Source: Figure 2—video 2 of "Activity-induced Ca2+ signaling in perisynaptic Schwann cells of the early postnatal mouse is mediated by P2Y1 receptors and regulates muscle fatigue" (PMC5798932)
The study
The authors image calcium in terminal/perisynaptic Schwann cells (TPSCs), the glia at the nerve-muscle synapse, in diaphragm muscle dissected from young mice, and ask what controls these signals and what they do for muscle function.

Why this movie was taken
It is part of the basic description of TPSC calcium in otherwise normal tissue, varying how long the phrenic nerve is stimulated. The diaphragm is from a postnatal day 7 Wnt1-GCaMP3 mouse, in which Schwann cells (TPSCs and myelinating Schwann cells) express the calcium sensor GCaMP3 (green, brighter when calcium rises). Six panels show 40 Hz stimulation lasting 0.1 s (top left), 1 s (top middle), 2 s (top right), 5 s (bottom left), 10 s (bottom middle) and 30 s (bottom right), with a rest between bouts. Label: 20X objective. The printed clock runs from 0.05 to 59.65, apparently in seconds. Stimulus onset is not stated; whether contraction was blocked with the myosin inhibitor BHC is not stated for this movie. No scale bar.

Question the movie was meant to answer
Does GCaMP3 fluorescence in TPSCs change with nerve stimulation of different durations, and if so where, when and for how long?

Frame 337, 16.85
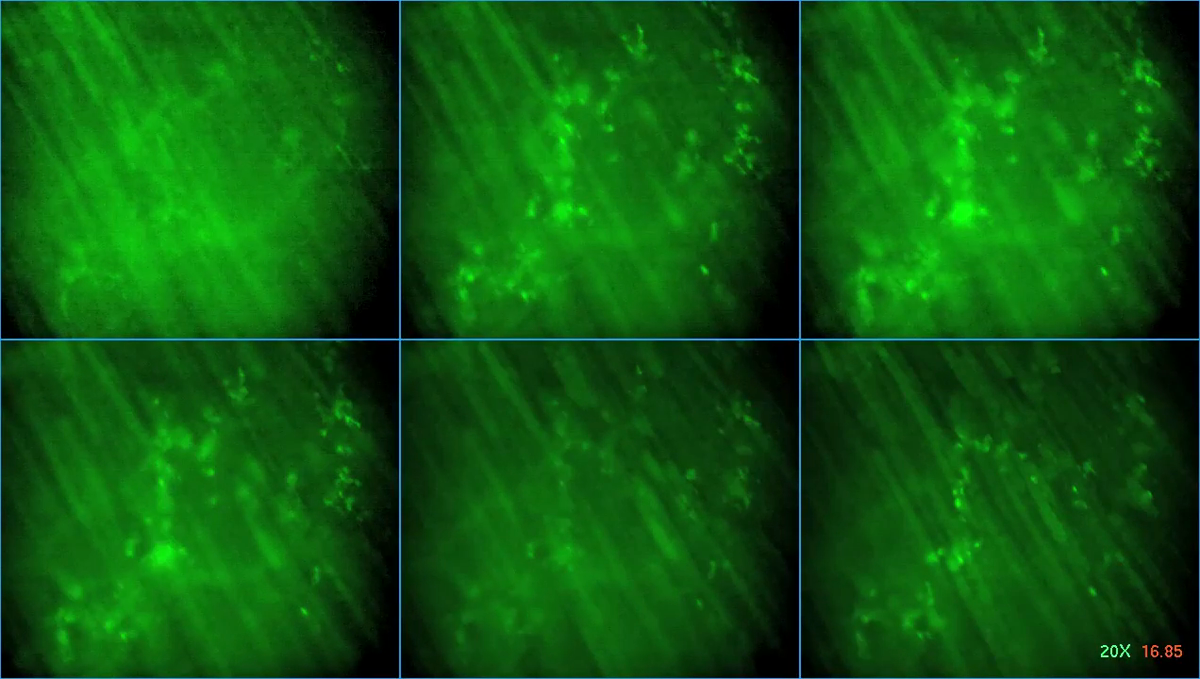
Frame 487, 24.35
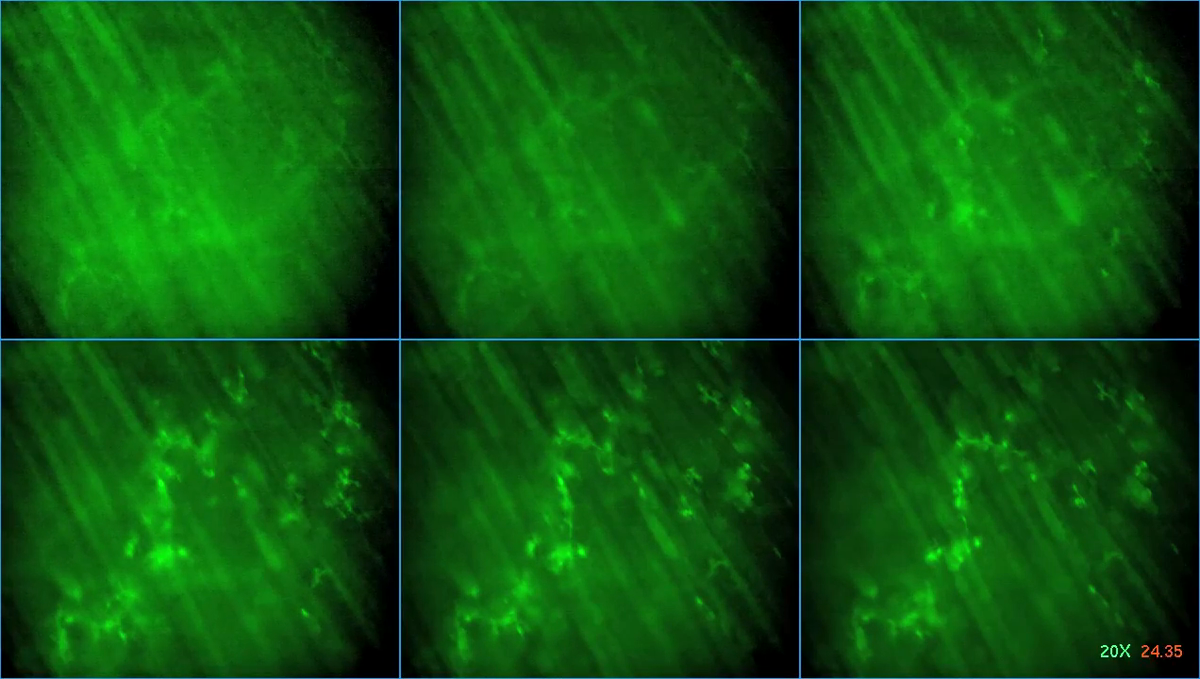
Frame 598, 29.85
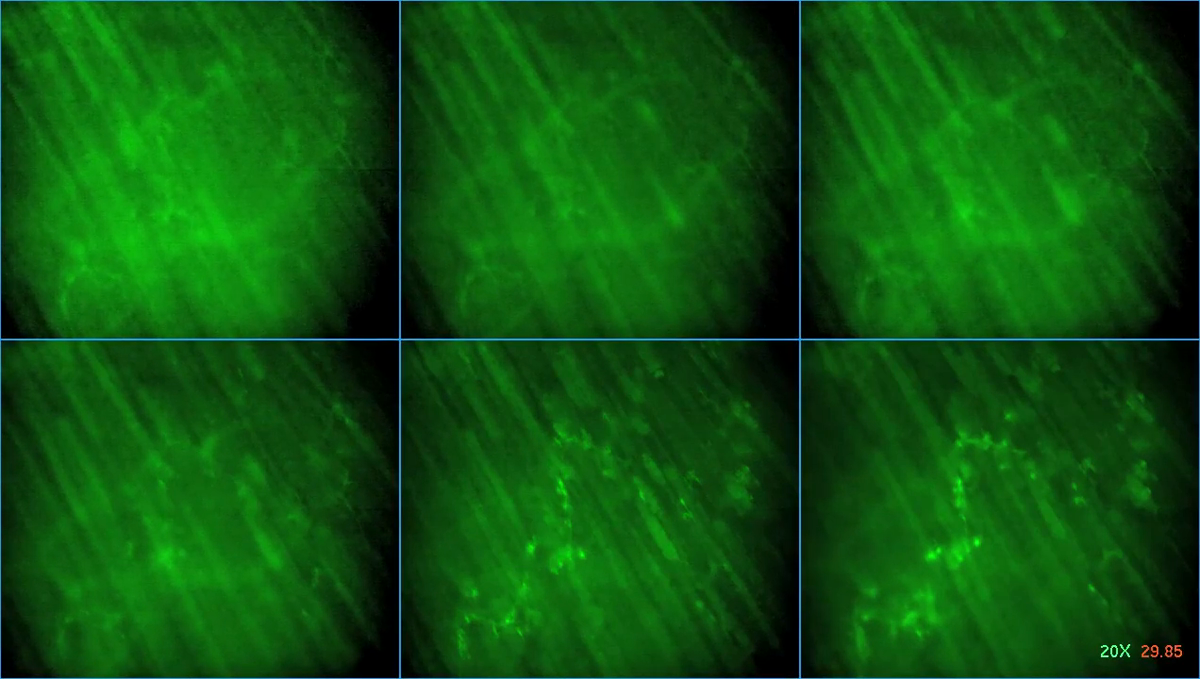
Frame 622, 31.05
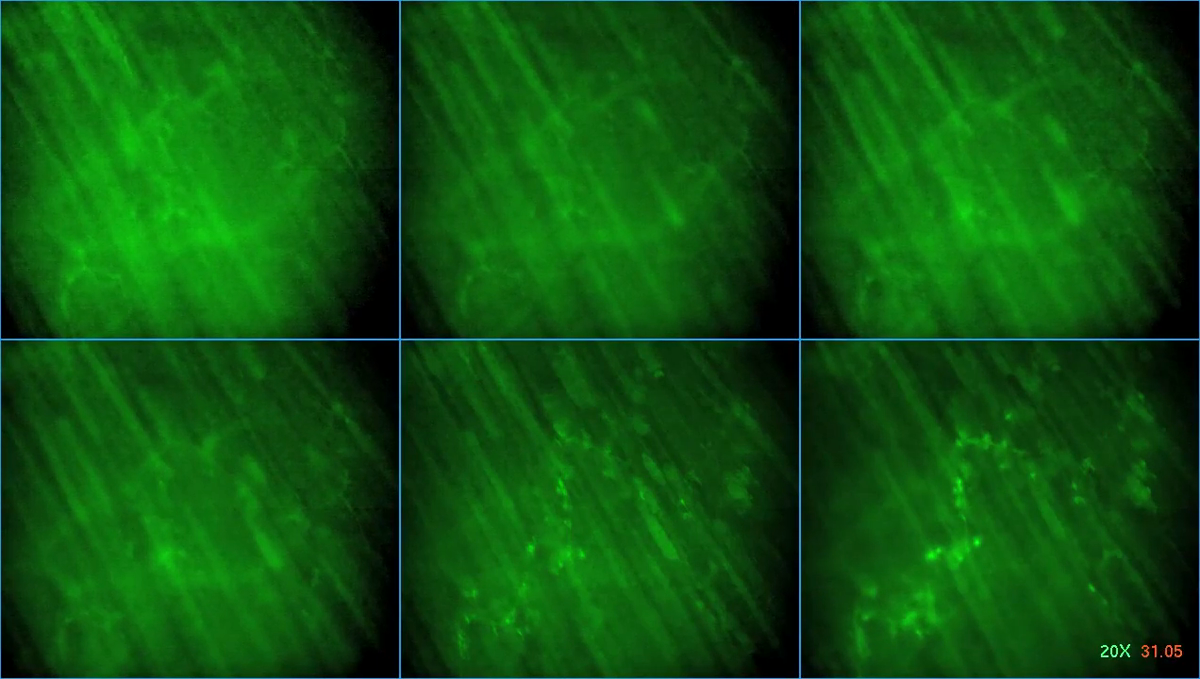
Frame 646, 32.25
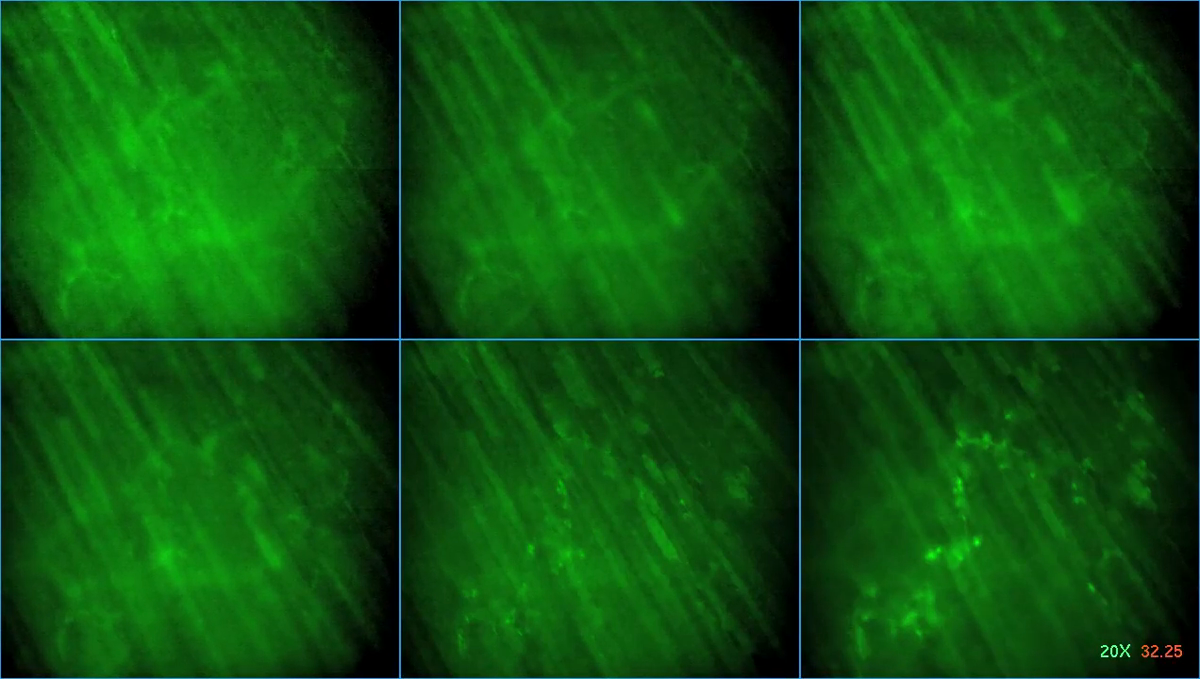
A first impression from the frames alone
Within one long train, some TPSCs respond briefly and others stay raised. Frames: a branched cell in the outer side group is bright around 19 to 25 s and nearly gone by about 29 to 31 s. The inner side cells fall to about an eighth of peak by 40.65. Cells along the top of the band and one small isolated cell along a fiber stay distinct until about 45 s. The nerve is probably still firing throughout. Bleaching alone would not be expected to produce such unequal losses, although depth and held contraction could. Inference: individual synapses may differ in transmitter depression, or TPSCs in receptor mix, store refilling or maturity. At P7, synapses are still being refined, so glial heterogeneity might relate to the state of each junction.

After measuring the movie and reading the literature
Synaptic glia fade at different speeds
While the nerve is still being driven, some glial cells at young nerve-muscle synapses lose their calcium rise (6 of 42 measured spots almost fully) and others keep at least half of it (15 of 42), and in a second muscle filmed twice at high magnification, seven of eight measured spots kept nearly the same order.

Terminal Schwann cells respond to nerve firing through P2Y1 receptors. Do they all fade together in one unbroken 30 s train?

They do not, in this muscle. Tissue displacement dates the train to about 15.5-45.5 s. After drift correction and local background subtraction, 6 of 42 ROIs are below 12% of peak before train end and 15 of 42 are still at half or more. The outer branched cell is at 13% by 30 s; the isolated cell along a fibre keeps 66% at 45 s. Neither is clipped. Two of the reader's details fail: the inner side cells fall to 21-39%, not an eighth, and the top of the band is mixed. Levels form a continuum, not classes.

Several measurements limit this. Without the background ring the branched cell is at 43%, not 13%, at 30 s, and early faders shift by 1-5 s; the order against persistent cells remains. The muscle slides 2-7.5 px. When it relaxes, 4 of 42 ROIs brighten, so focus distorts those. The 6 faded ROIs do not return, but most lie where relaxation is incomplete. Spread is wide in one of three other wild-type muscles and narrow in two.

Does a cell keep its rank? The proper test, a repeated 30 s train with contraction blocked, is not in this movie. The nearest available test speaks against: the level 10 s into stimulation does not correlate between the 10 s and 30 s bouts (rho 0.23, p 0.21), though most cells are still high then. In favour, decay after 5 and 10 s bouts correlates with persistence in the 30 s bout (0.54 and 0.41; 2 s is borderline). The best support is another movie, with two consecutive bouts of one 60X field: seven ROIs keep their order (rho 0.89-0.96). An eighth, weak ROI disagrees, and including it gives about 0.71 (from a check values). That is one muscle, about six independent cells, matched by eye, with the slowest partly clipped.

The source paper already plots unequal single-cell decays in Figure 2C and gives 13.35 +/- 4.22 s for half decay, discussing variability only for onset. Cultured astrocytes show similar heterogeneity to ATP. What is left as new is only the between-bout rank, and its evidence is mixed.

Conclusion: graded differences in calcium persistence are probably real (about 70%). A stable trait is possible (about 25%). Transmitter depression, receptor mix, store refilling and synapse maturity are all untested. Useful follow-up: repeat long trains with contraction blocked, then label axons and fibre types.

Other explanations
1. Held contraction or focus change, about 15% as main cause. Fibres creep 2-7.5 px and mostly return. 4 of 42 ROIs (7, 17, 18, 33) brighten by more than 15% of peak on relaxation, so defocus distorts those. The 6 of 42 faded ROIs (2, 9, 13, 19, 25, 38) stay at 12% or less at 46-47 s. Limit: most of these lie on the right, where fibres are still displaced up to 3-4 px at that time, so the return test is incomplete.
2. Scattered light and background subtraction, about 8%. Fade times shift by several seconds without the ring. No nearest-neighbour clustering of t50 (p 0.27), but a weak left-right gradient (rho -0.37, p 0.04).
3. Display clipping or indicator saturation, about 5%. 5 of 42 ROIs clip in the 30 s panel; 27 unclipped ROIs still span 26-48 s; peak does not predict t50 (rho -0.15, p 0.42). The lowest 60X cell is clipped in 23-29% of box pixels, but the other five ROIs alone keep order (rho about 0.9, hand calculation).
4. Bleaching, about 2%. Unequal fading under shared light, and renewed responses in other bouts.
Static optical conditions such as depth are shared by both 60X bouts, so repetition alone does not prove biology.
Within the real-biology share: conduction or transmission failure in some units (the paper groups cells with fast, intermediate and slow time to failure, Fig 4D legend), and synapse refinement at P7. Both untested.

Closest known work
PMC5798932 (source, opened) is nearest: same cells and stimulus, unequal single-cell decays plotted in Fig 2C. Left as new: only the between-bout comparison of decay rank, from one muscle at 60X and mixed in the main movie.
PMC3201978 (opened): cultured astrocytes given ATP, glutamate or histamine show substantial cell-to-cell kinetic heterogeneity, including sustained and single-spike classes, and were tested with repeated ATP. Different glia, bath agonist, no nerve.
PMC10224840 (opened by keyword): NMJ purinergic review; no per-cell TPSC decay data in the passages returned.
Darabid 2013 (cited in source; not found in search, not opened): neonatal TPSCs change response magnitude with nerve activity; amplitude, as the source describes it.
PMC7316509 and PMC12956019: titles and openings only.

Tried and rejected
Sharp classes: levels are continuous. Same-time level repeated between bouts: no (10 s vs 30 s bout rho 0.20-0.23; unclipped ROIs, 10 s bout at 25 s vs 30 s bout at 30 s, 0.07; 5 s vs 30 s bout at 20 s 0.003; only 5 s vs 10 s bout gave 0.58). Spatial clustering: p 0.27. Late responders fade sooner: rho -0.26, p 0.15. Peak predicts persistence: rho -0.15, p 0.42. Thin right ROI at 60X: too weak, and discordant between bouts. The isolated fibre cell could not be tested for repetition, as the matched position had almost no signal in the 2 s and 5 s bouts. Jumps about every 1.2 s look like video keyframes.

